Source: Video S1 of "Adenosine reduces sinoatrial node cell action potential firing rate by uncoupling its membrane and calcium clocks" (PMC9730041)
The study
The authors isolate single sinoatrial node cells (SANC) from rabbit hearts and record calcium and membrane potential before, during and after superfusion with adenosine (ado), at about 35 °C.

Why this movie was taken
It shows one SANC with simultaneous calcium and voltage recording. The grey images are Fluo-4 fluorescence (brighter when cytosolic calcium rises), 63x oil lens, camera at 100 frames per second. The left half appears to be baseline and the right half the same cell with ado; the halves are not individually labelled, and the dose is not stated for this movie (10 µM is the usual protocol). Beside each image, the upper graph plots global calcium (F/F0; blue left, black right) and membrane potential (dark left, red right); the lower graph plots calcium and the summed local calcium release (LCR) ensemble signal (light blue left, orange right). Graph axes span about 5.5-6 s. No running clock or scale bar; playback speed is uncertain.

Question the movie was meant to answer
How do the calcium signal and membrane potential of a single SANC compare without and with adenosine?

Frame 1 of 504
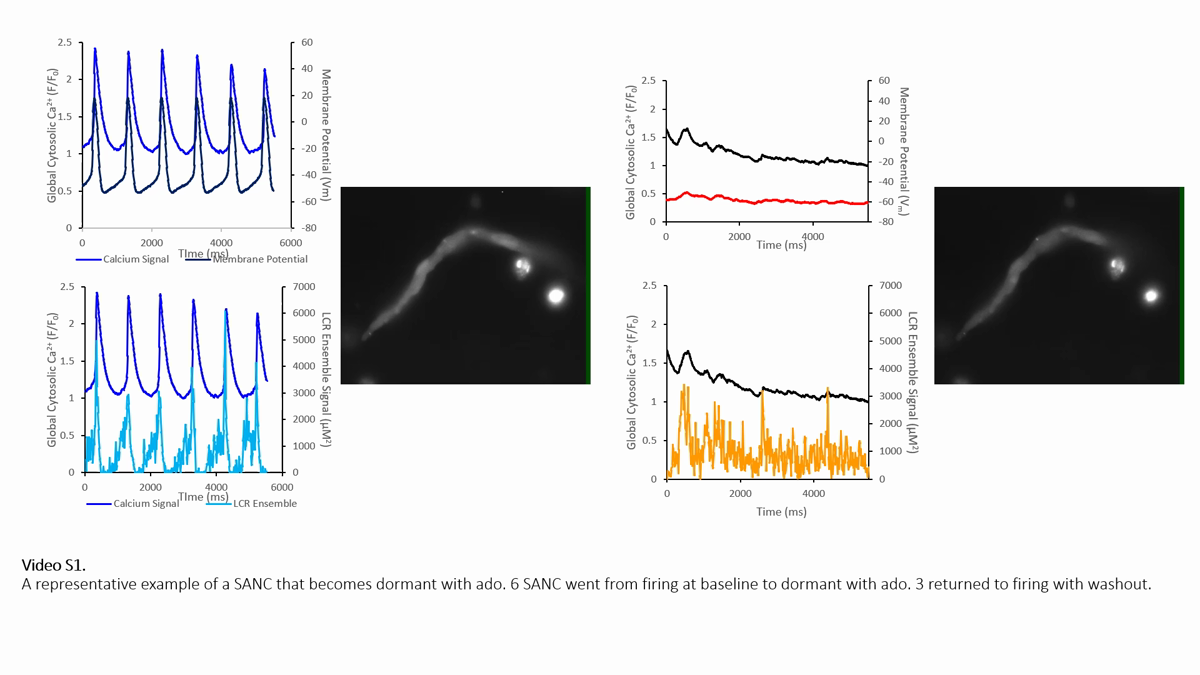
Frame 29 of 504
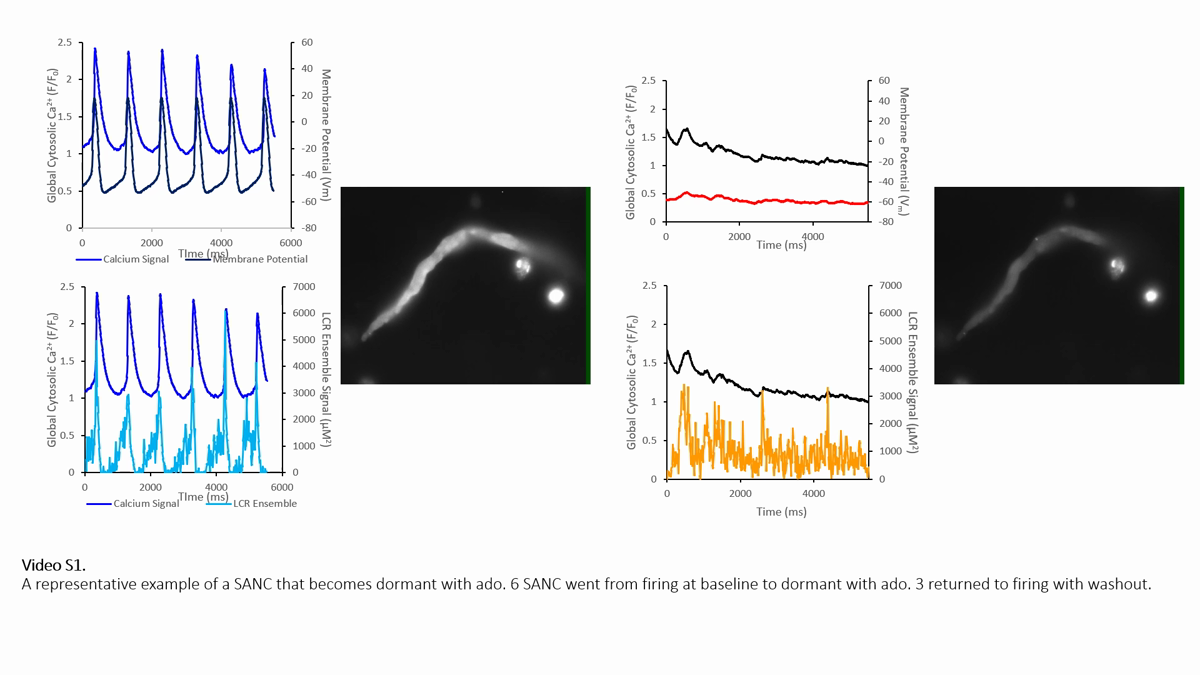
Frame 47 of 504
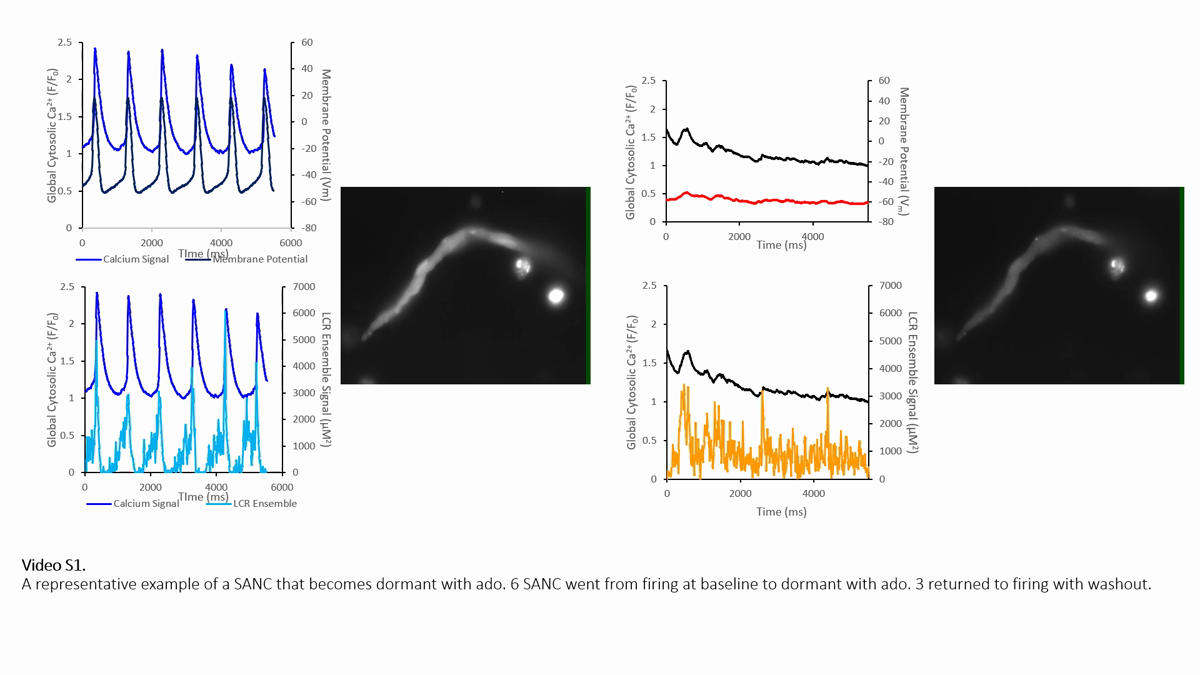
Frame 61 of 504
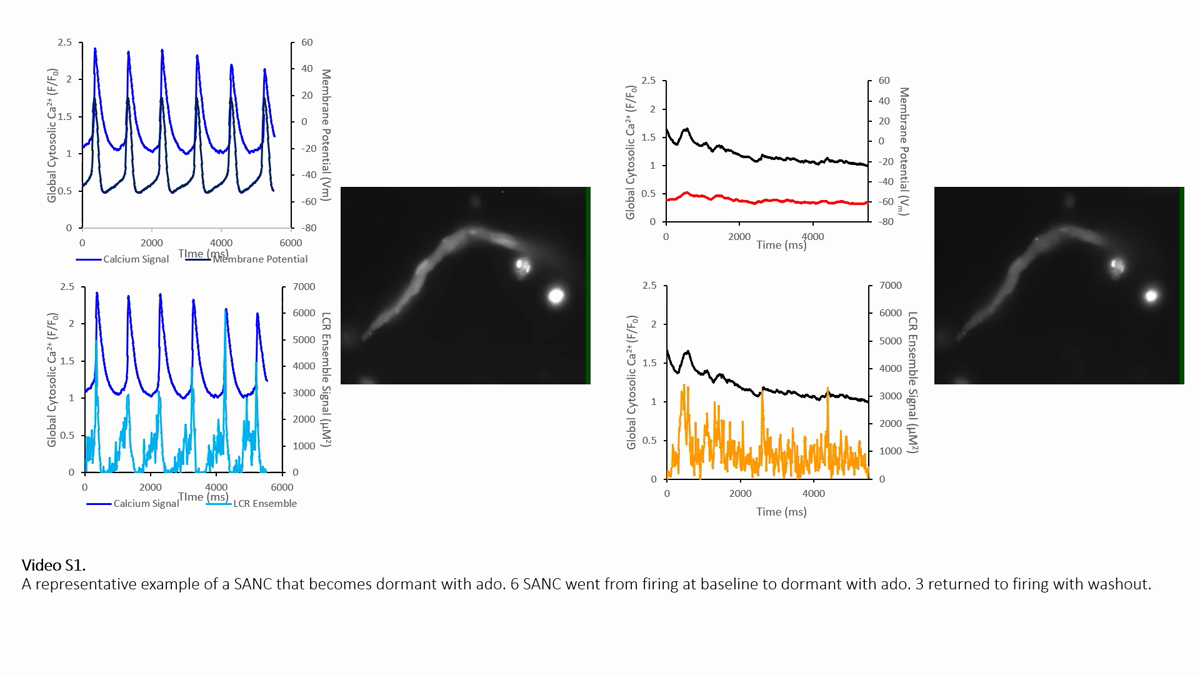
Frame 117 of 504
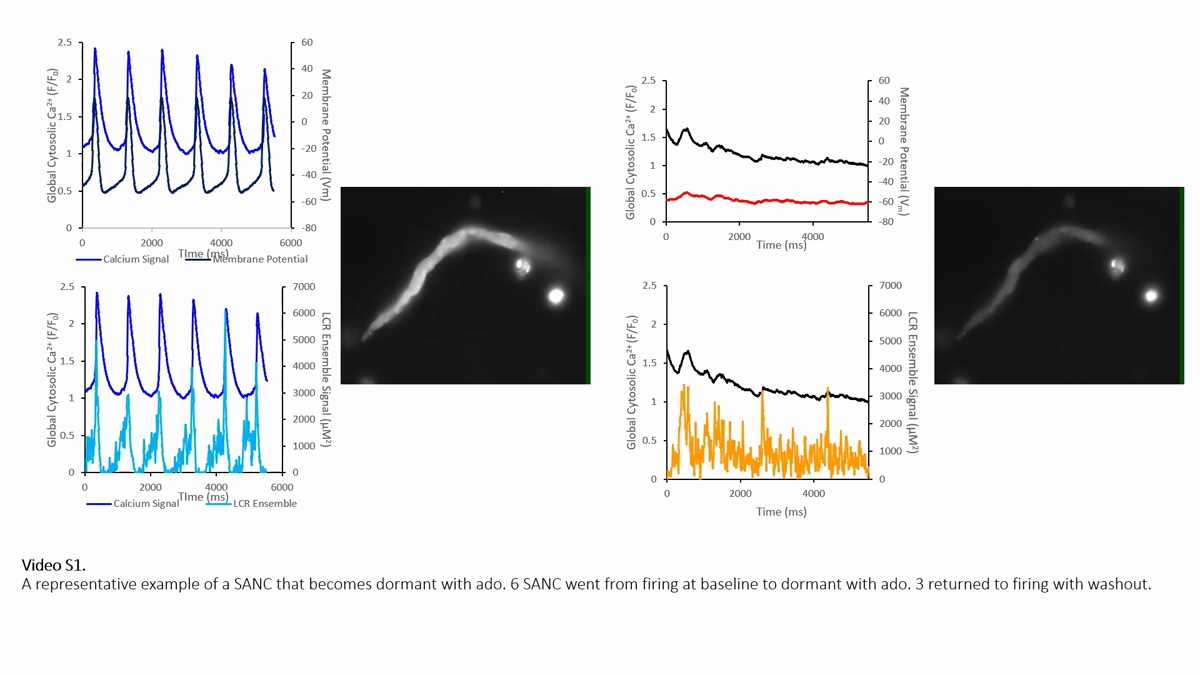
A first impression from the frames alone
Dormant cell may make dying, near-beat-period failed cycles rather than random release. Seen: the adenosine voltage trace humps near 0.55 s and more weakly near 1.4 s, with calcium humps at about the same times, then both settle. The spacing, about 0.85 s, is near the baseline cycle of about 1 s. The LCR trace is tallest near 0.5, 1.4, 2.7 and 4.5 s, so its larger surges seem to move apart while voltage flattens near -60 mV. Known: coupled calcium and membrane clocks can produce subthreshold oscillations. Inference: adenosine may turn the pacemaker into a damped, slowing oscillator, with the calcium clock still cycling after the membrane response is lost. Four surges read from a small graph are weak evidence, and random clustering could mimic this.

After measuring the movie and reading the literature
Silenced pacemaker cell: no calcium rhythm detected
In one heart pacemaker cell silenced by adenosine, calcium and voltage still rose and fell together by small amounts, but no beat-like rhythm could be detected in the calcium releases, although a brief dying rhythm could not be ruled out.

A pacemaker cell fires when small calcium releases build together and help depolarise the membrane to threshold. The first reader proposed that a cell silenced by adenosine rings down like a damped, slowing oscillator, its calcium clock outliving the membrane response.

Two limits come first. This is one printed 5.5 s record of one cell. And the rhythm test detects only strong sustained rhythms: power was 0.65 for the largest, but 0.04-0.08 for damped ones. A brief ring-down is therefore not excluded.

The humps are real: voltage peaks at 0.56 and 1.38 s, calcium humps nearby, and high LCR points at 0.47, 1.3-1.4, 2.60 and 4.375 s. The proposed rhythm is not supported. A calcium hump and LCR surge at 1.07 s were passed over, and voltage was falling then. Whether surges move apart depends on the threshold. LCR autocorrelation near the beat period is 0.11, no more than surrogates, against 0.68 for the baseline trace.

Coupling is mixed. Five of five large LCR surges fall on calcium humps (p=0.016), but the two come from the same fluorescence. Only three of five fall near voltage peaks (p=0.20), so I withdraw the claim that each burst brings a voltage bump. As continuous signals, calcium and voltage do covary, r=0.76 after 2 s (p=0.006), so loss of the membrane response is not supported; LCR and voltage then correlate only at 0.32. Voltage is level with or slightly ahead of calcium, so cause is untested.

The adenosine images are 394 frames repeated. At the baseline half's timing they do not reproduce the printed calcium forward, whereas the baseline half matches at r=0.97. Reversed, the clip follows the slow trend (r=0.87-0.93), yet its releases rise fast and decay slowly when played forward, so another stretch of time is likelier; this is inference. In the clip, release is clustered across the cell (p=0.001) but no periodicity was detected (p=0.66).

Best reading, about 70%: irregular, partly synchronised release below threshold. The source already describes stochastic LCRs, a failed AP attempt (Figure 7D) and arrest, and its other simultaneous voltage-calcium figures show firing cells. PMC8063038 found by FFT and autocorrelation that dormant guinea-pig cells lack rhythmicity. What remains is the adenosine setting in one cell, plus a caution about pairing these images with this graph.

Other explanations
1. Damped, slowing coupled-clock oscillation (first reader): about 15%. For: first two voltage peaks 0.82 s apart and shrinking; not excluded, because damped rhythms were detected only 4-8% of the time. Against: calcium hump and surge at 1.07 s while voltage falls, uneven later peaks, threshold-dependent intervals.
2. Independent random releases without coordination: about 10%. For: surges match voltage peaks no better than chance by count. Against: clustering in the clip (p=0.001), though shared brightness changes, as at frames 126-128 which I repaired, could inflate it; calcium-voltage covariation.
3. Movement, perfusion, electrode or lamp artefact for the main printed humps: about 5%. Against: optical and electrical signals covary. For, in images only: dim frames 126-128.
The slow printed calcium fall from about 1.65 to 1.0 could be decay after earlier beats, bleaching or wash-in; these were not separated.

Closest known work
Nearest: PMC8063038 (opened, passages). Guinea-pig dormant SANC with simultaneous voltage, calcium and LCR ensemble; FFT and autocorrelation showed no rhythmicity in dormant cells and robust rhythm in firing ones; missed ignitions as cAMP wakes a cell. Same: signals, test, answer. Left as new here: only the setting, one rabbit cell silenced by adenosine, which is not enough for a claim.
PMC13174630 (opened, passages; preprint): rabbit cells, some made dormant by carbachol; all dormant cells displayed noisy subthreshold voltage oscillations, and dormant cells are described as generating stochastic LCRs. Differs: muscarinic agonist.
PMC9730041 (opened, source): stochastic LCRs, failed AP attempt and arrest with adenosine.
PMC3695077 (abstract opening only): beat-to-beat variation of LCR timing in firing cells.

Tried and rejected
LCR surges matched to voltage peaks: 3 of 5, p=0.20, so the earlier wording that bursts go with voltage bumps of 1.5-7 mV is withdrawn. The 1.33 mV response at 1.07 s was a window error. Periodicity of LCR, calcium and voltage: none against AR(2) surrogates (p=0.73, 0.85, 0.85; LCR after 0.7 s p=0.32) or block shuffle for LCR (p=0.49); low power for damped rhythms. Slowing surges: threshold dependent. Membrane response lost: not supported by late calcium-voltage r=0.76, though late LCR-voltage is only 0.32. Fitting the adenosine clip to its graph: forward r=0.80 only at 20 ms/frame, the search limit; reversed r=0.93 at 17.5 ms/frame and 0.87 at 11 ms/frame; looped 0.35. Detrended best fits are 0.69 and 0.62 at other settings. I take the reversed fit as one slow trend, because release steps in the clip rise fast and decay slowly when played forward (kymograph), but reversed or retimed play is not formally excluded. Lengthening surges in the clip: after repairing dim frames, 539, 748, 979, 803, 275 ms, regularity p=0.41.

